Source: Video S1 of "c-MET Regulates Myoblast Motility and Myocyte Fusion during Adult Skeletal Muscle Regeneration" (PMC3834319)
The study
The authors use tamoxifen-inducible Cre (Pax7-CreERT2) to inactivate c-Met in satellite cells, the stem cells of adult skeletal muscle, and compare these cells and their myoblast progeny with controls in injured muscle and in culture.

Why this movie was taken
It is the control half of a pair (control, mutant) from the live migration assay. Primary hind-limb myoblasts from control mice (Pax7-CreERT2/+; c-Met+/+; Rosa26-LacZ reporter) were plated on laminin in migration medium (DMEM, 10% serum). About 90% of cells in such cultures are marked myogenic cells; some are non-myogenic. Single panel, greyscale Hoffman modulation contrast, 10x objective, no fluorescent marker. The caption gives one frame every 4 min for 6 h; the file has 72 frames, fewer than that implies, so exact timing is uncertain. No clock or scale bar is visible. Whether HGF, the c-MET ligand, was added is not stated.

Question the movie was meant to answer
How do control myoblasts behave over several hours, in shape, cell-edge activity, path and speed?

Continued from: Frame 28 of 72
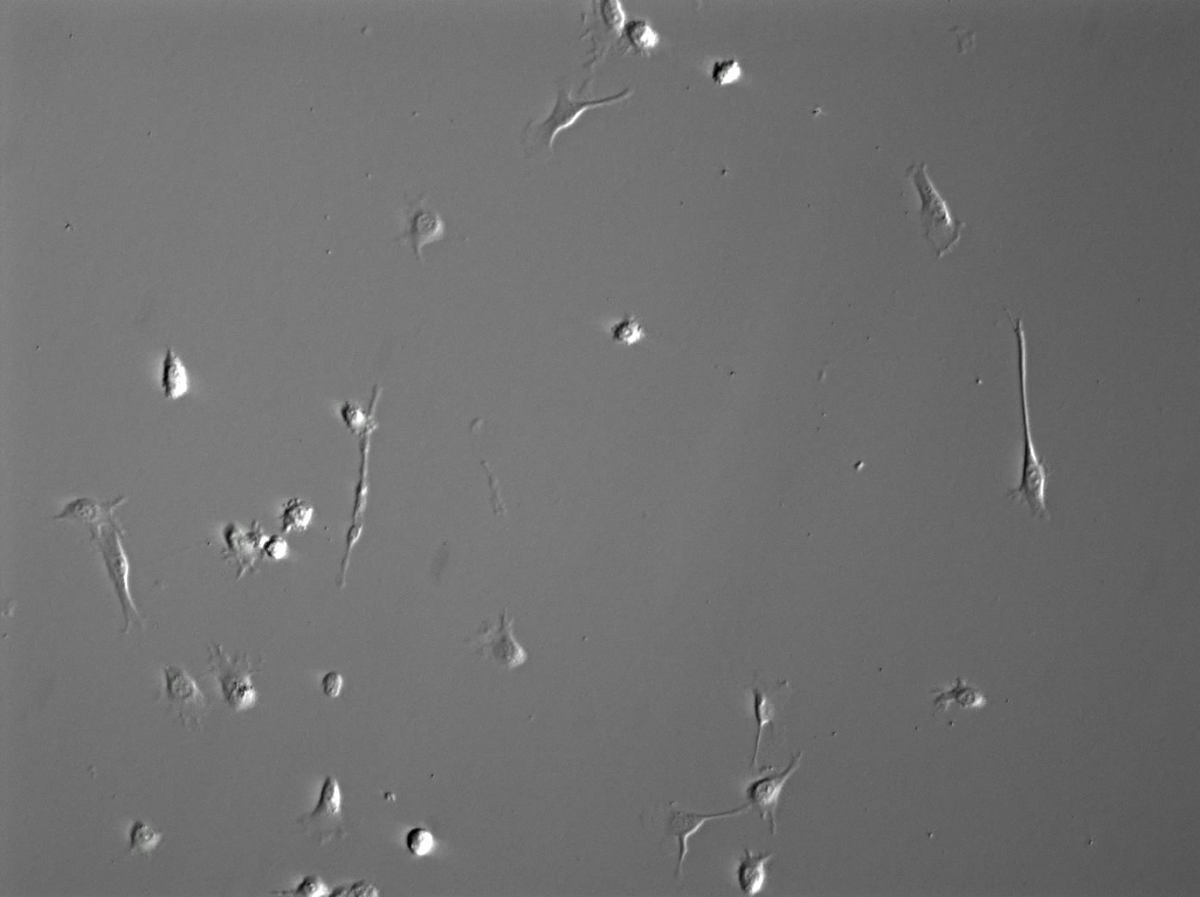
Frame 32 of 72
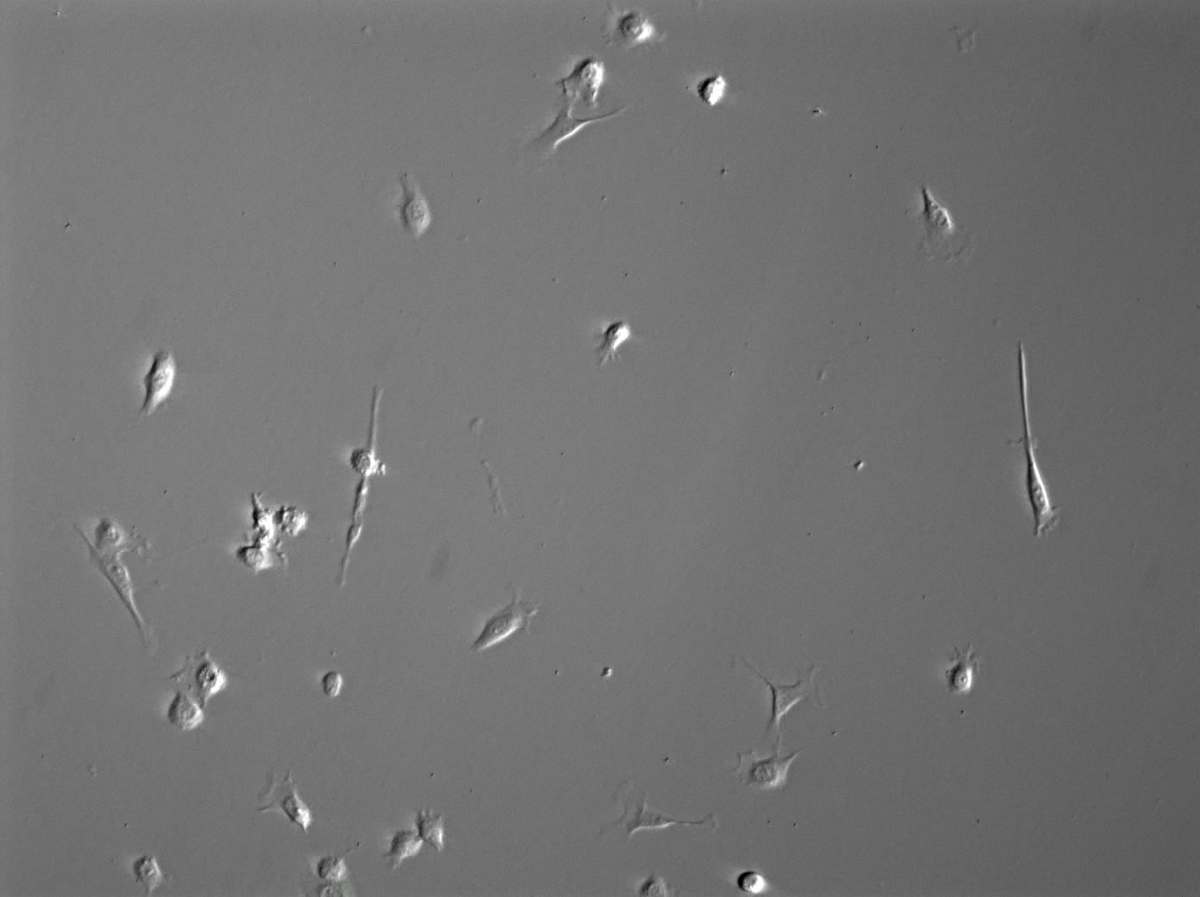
Proliferation now visibly joins migration: the bright sphere near the bottom was a myoblast in mitosis, which settles the choice I left open between mitotic rounding and detachment. It cleaves into two bright halves within one to two frames, and about two frames later both daughters have flattened and sent out spikes, still side by side. In dividing cells generally, cortical myosin rounds the cell and an actomyosin ring cuts it; integrin adhesion then rebuilds, so crawling is interrupted only briefly. A spiky cell at the lower edge now rounds up too, but has not cleaved.

The small partner cell crawls steadily down the longest spindle, perhaps using it as a track, while the spindle stays passive. One of the top pair travels down to touch the branched spindle, and the debris-bearing cell closes on its neighbour. The left pair overlaps further with both nuclei distinct, so no fusion is evident. The right-hand spindle resumes its advance as its tail shortens.

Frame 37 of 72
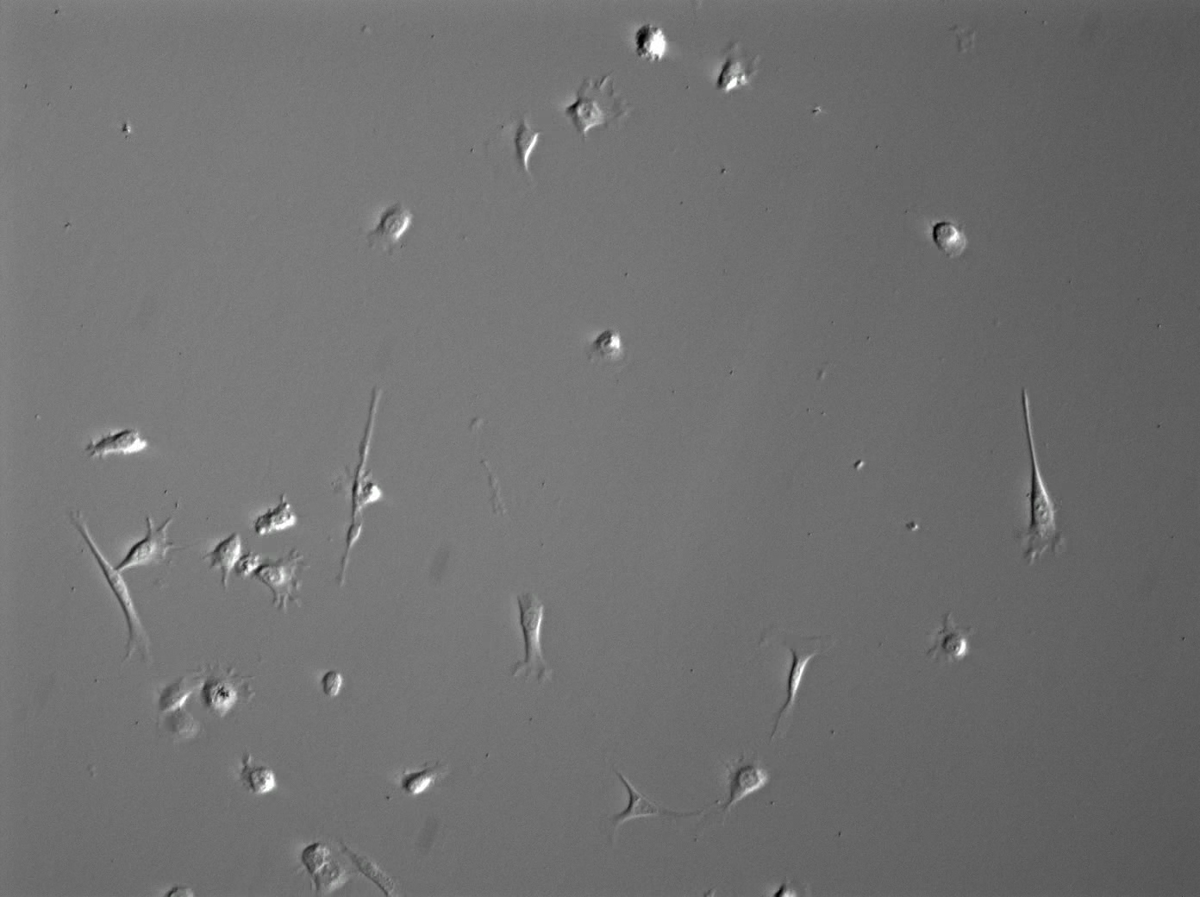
Myoblasts are still cycling while they migrate: two more complete cleavage. The rounded cell at the lower edge becomes two bright halves by the next frame, then moves mostly out of view. The debris-bearing cell's neighbour rounds beside it, holds as a sphere for about two frames, cleaves, and its daughters have flattened side by side by now. The debris-bearing cell stays attached and spiky throughout, so contact with a crawling cell did not block mitosis. The earlier daughters have parted, and one clearly crawls away, so post-mitotic adhesion soon supports travel.

The compact granular clump opens into at least two spread, spiky myoblasts and smaller granular bodies, which strengthens the case that it contained living cells. The top pair disengages. The left pair draws its two bodies apart but stays joined at one tip, and at the lower right two cells are linked by a long, thin process that bows and then thins. In each case the bodies remain distinct, which argues against fusion. Below the long spindle, a flat cell collapses its old front and builds a downward fan, while the right-hand spindle advances as its tail shortens.

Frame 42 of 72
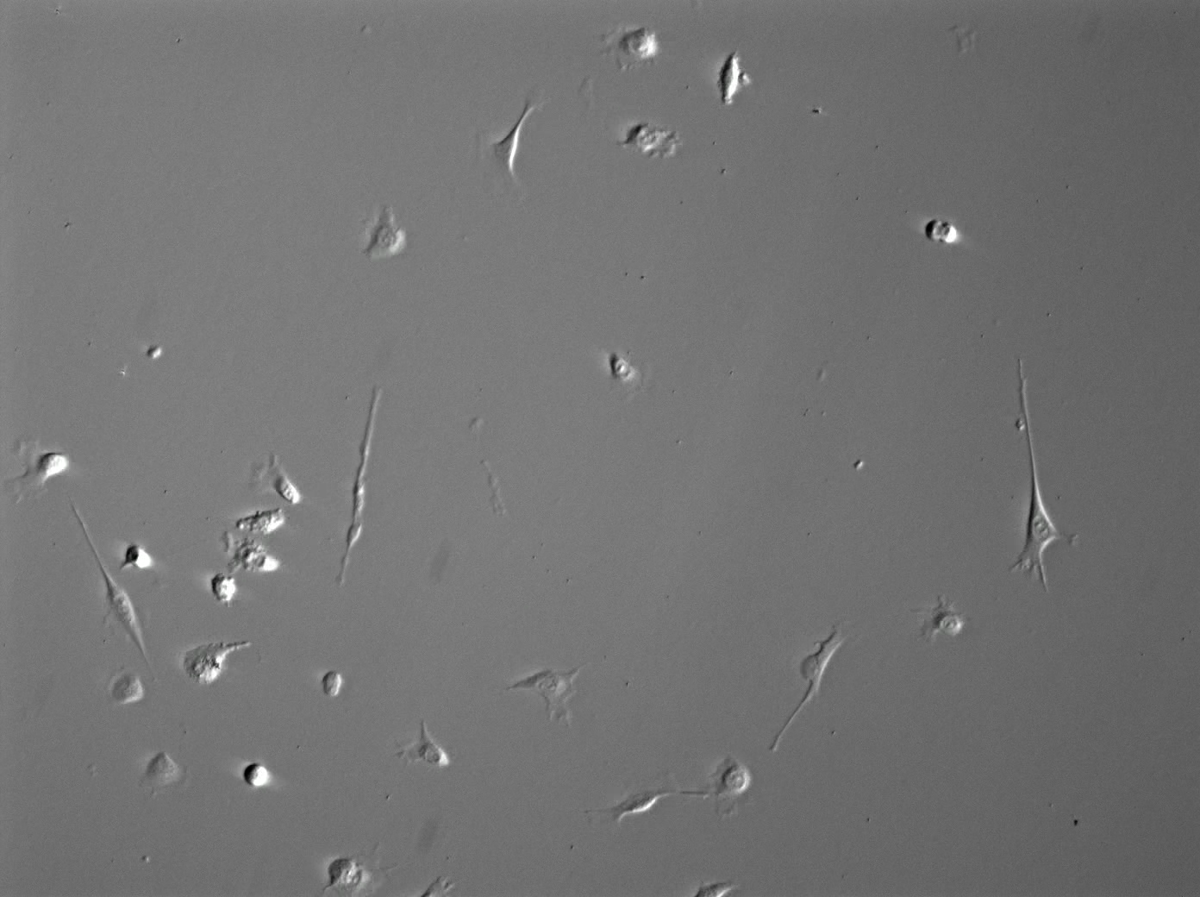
Contact now redirects some myoblasts, while others round up or complete division. The small partner cell crosses the longest spindle and leaves it sideways, so that spindle was at most a temporary track. It crawls into the granular cells, touches one, then builds a fan facing away, as contact inhibition would predict, though its nucleus has barely followed yet.

The daughters beside the debris-bearing cell briefly narrow, then pull apart and spread as separate flat cells. The debris-bearing cell sends a long process to its other side, its material still aboard.

Three cells round up. The upper-right one holds as a sphere for several frames and now looks two-lobed, probably early cleavage. The cell joined to the left spindle withdraws its spikes, detaches and rounds, but already shows a small projection, so contraction may fit better than mitosis. The bottom one remains a sphere, unresolved.

The flat cell below the long spindle releases its rear and advances, then splits into competing arms. The right-hand spindle's front also branches and its nucleus advances, but its rear tip grows backward again instead of following, so the cell lengthens by about a third. That end is still protrusive, as it was earlier, and not just a passive tail.

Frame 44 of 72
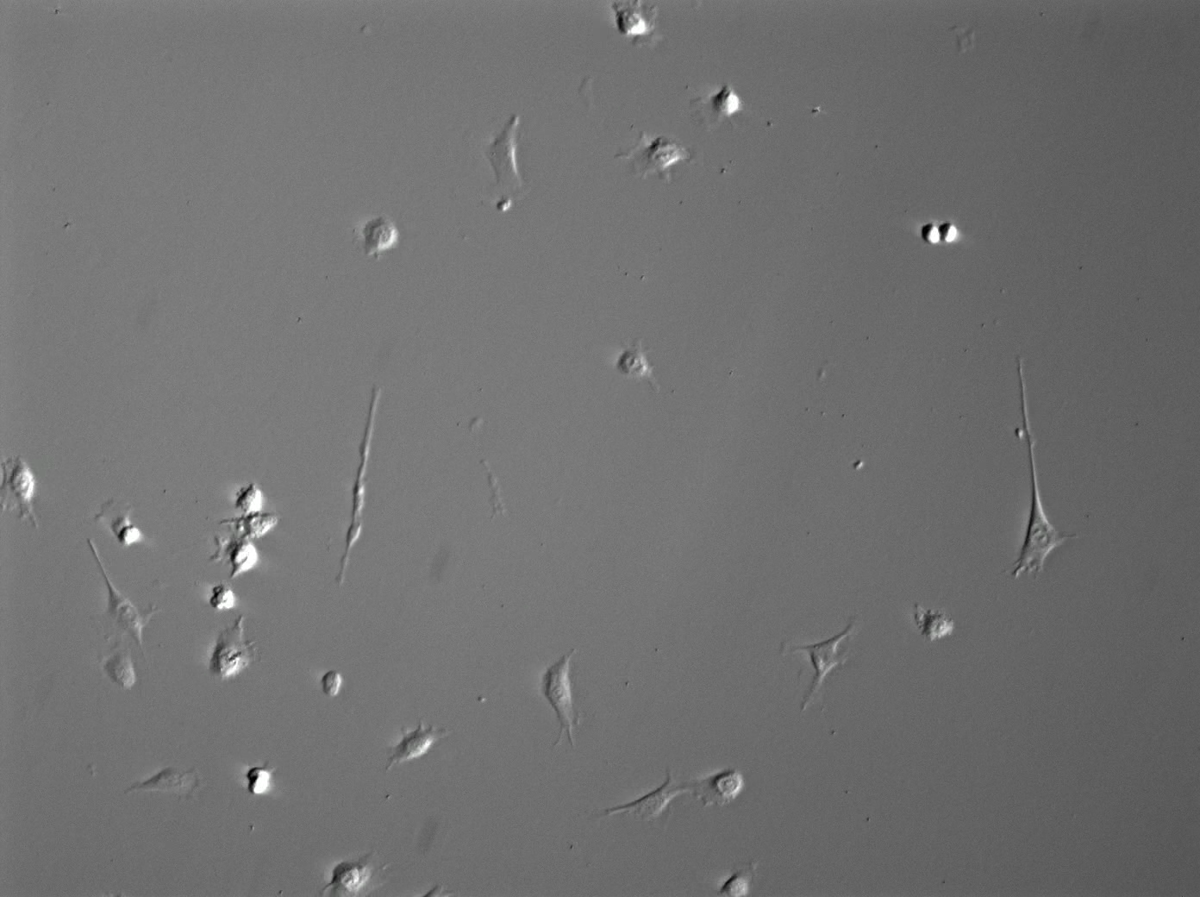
Cell division and crawling continue side by side. The upper-right myoblast completes cleavage within one frame, confirming mitosis, and its daughters are still unspread spheres. The bottom sphere elongates and then looks two-lobed, so it is probably entering cytokinesis. By contrast, the rounded cell near the left spindle spreads a fan again without dividing, which supports contraction over mitosis.

Contact inhibition was again too confident a reading for the small partner cell: its fan collapses and it rounds up against the granular cells instead of escaping.

Polarity also changes quickly. The three-armed cell in the lower middle resolves into a two-ended spindle, while the branched spindle to its right shortens its tail and gains a third arm. The left spindle draws in its long tail with little nuclear advance. The debris-bearing cell's body shifts toward its recent process, which is then replaced by a new upward one. One of its neighbour's daughters elongates and the other reaches the left spindle, so both rebuilt their grip soon after division.

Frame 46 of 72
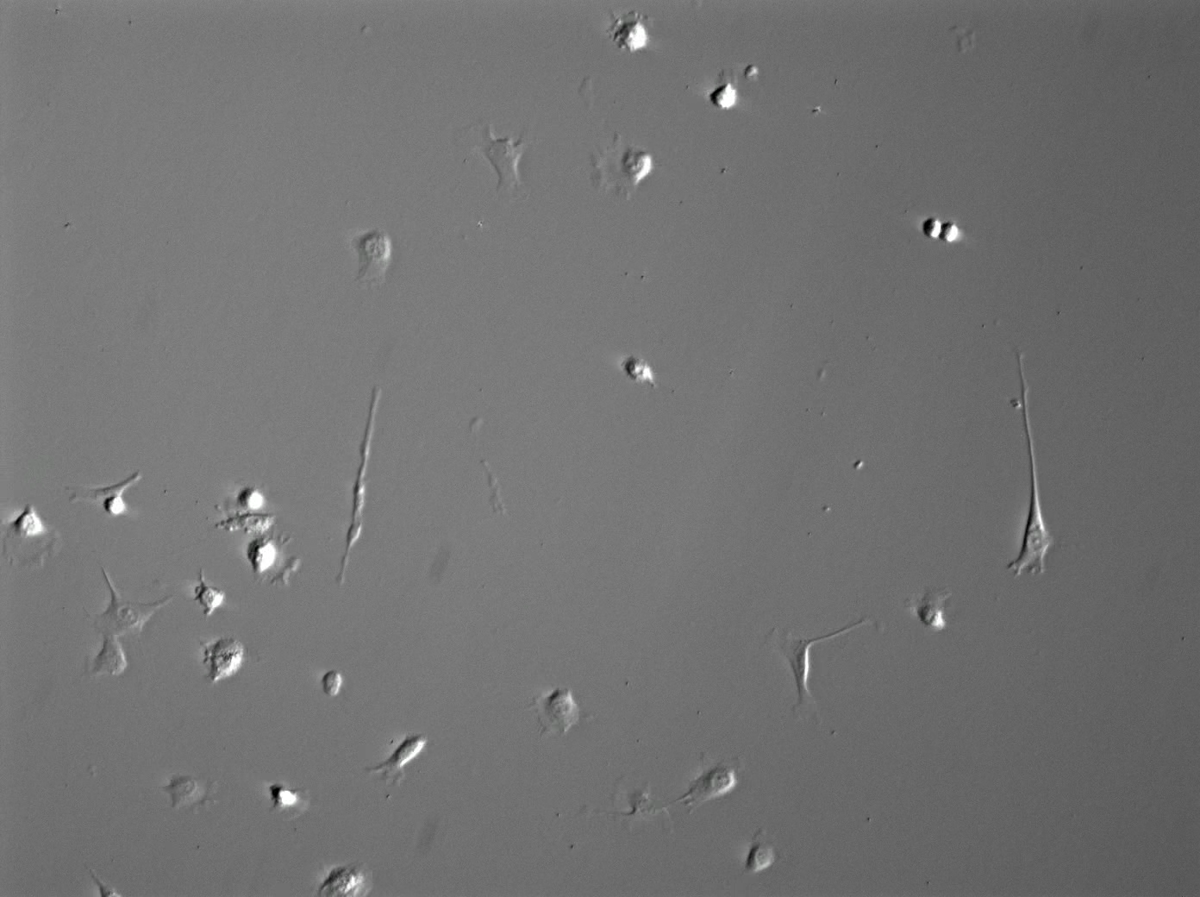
The myoblasts are rapidly resetting polarity, with several contracting and then choosing a new front. The bottom two-lobed cell sends out spikes and shifts a short way as one bright body, and no pair of side-by-side daughters appears. A contractile shape change could explain this, but a division that left one daughter lying on the other would look much the same, so it stays open. The daughters at the upper right remain paired, unspread spheres, slower to regain grip than the first pair.

The left-edge cell first contracts, then spreads a broad fan downward as its body shifts that way. The compact cell near the left spindle builds a wide, curved front with its body close behind, consistent with actin-driven protrusion coupled to traction. Others lose direction: the lower-middle spindle withdraws both ends into a spiky disc, and the debris-bearing cell loses its upward process. The branched spindle lengthens one arm with little nuclear advance. The small partner cell, which had rounded against the granular cells, becomes a smooth sphere at the top of their stack, so mitotic rounding is possible. The longest spindle stays still.

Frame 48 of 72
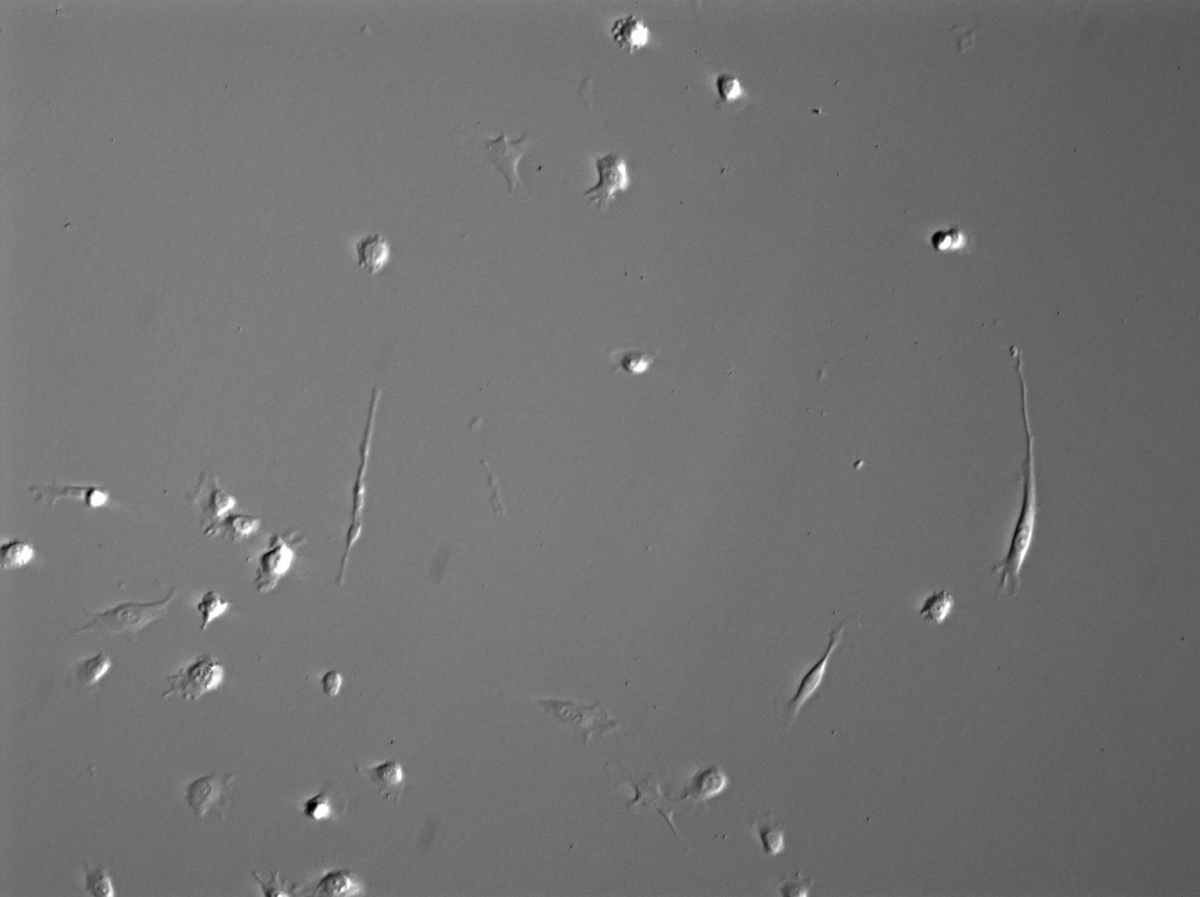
The myoblasts are giving up competing protrusions and settling on new axes, mostly by contraction. The branched spindle holds two arms at first, then snaps within one frame into a simple two-ended spindle, as if myosin tension pulled its weaker adhesions free. The lower-middle disc does the reverse, flattening into an elongated cell, so the direction it had lost is at least partly rebuilt.

The small partner cell spreads again and builds a fan without cleaving, so the mitotic rounding I suggested was probably a reversible contraction. The daughters at the upper right remain mostly rounded and in contact.

In the left group, the flat three-armed cell and the one beneath it part: one becomes a spindle, the other a compact body, with no sign of fusion. The left-edge cell's body follows its fan, which then collapses, while the debris-bearing cell, now granular over much of its surface, puts a spiky front out to one side. The right-hand spindle narrows its fan and its tips extend, but its nucleus hardly moves; the longest spindle remains still.

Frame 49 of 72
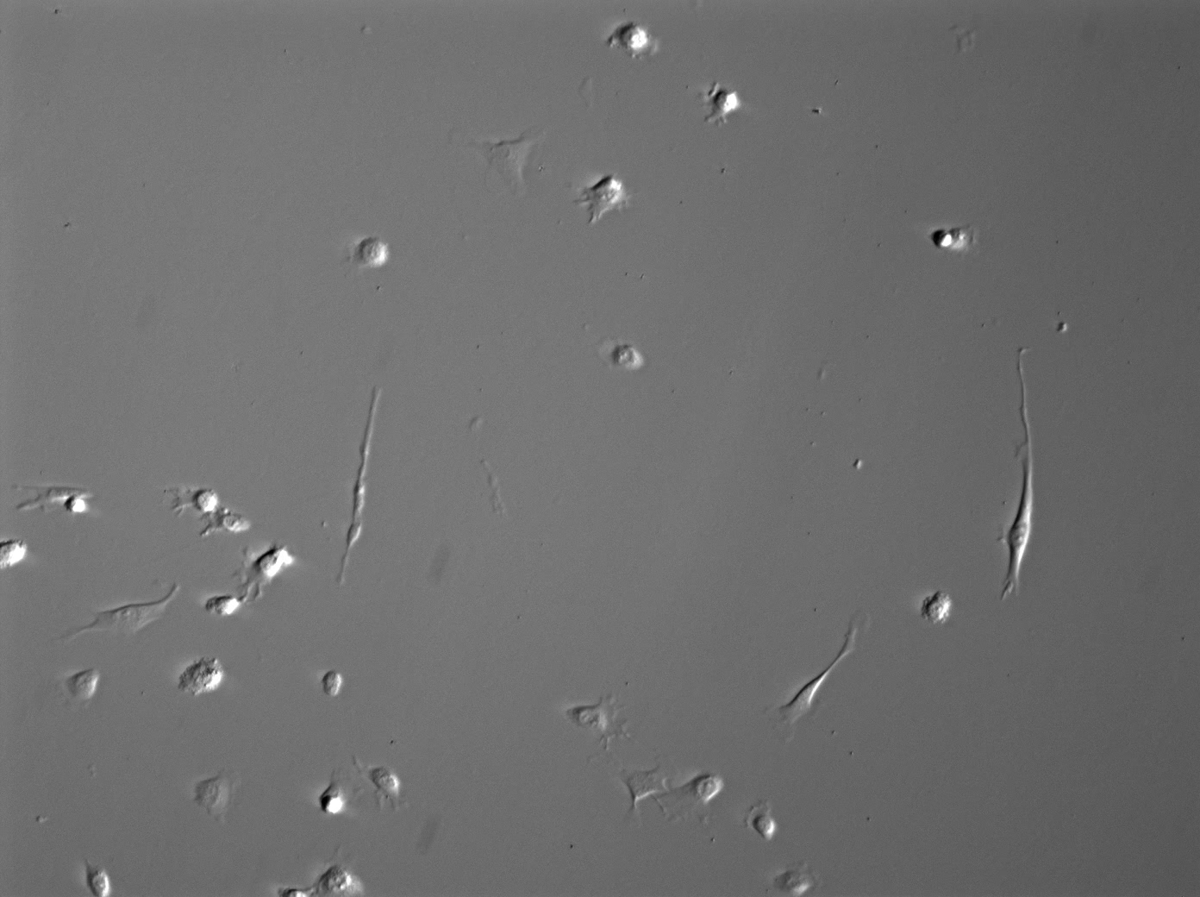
The myoblasts are again remaking their fronts within one interval, and few convert this into travel. Below the left group, the debris-bearing cell loses the spiky front it had just built and contracts to a rough, compact body, so that front never became a stable direction. Probably its new adhesions were too weak to hold against myosin tension. Above it, the compact cell draws in its spike and elongates, while the cell up and to its right redirects its protrusions into a process that meets it. Contact is new, and neither repulsion nor fusion is evident yet.

At the upper right, one daughter begins to flatten and put out a thin margin while its sister stays bright and rounded, so adhesion is returning asynchronously after this division. The compact cell near the top sprouts spikes, and the branched spindle broadens its lower end into a fan. The lower-middle cell contracts toward one end and extends a spiky front from the other side. The longest spindle remains still.

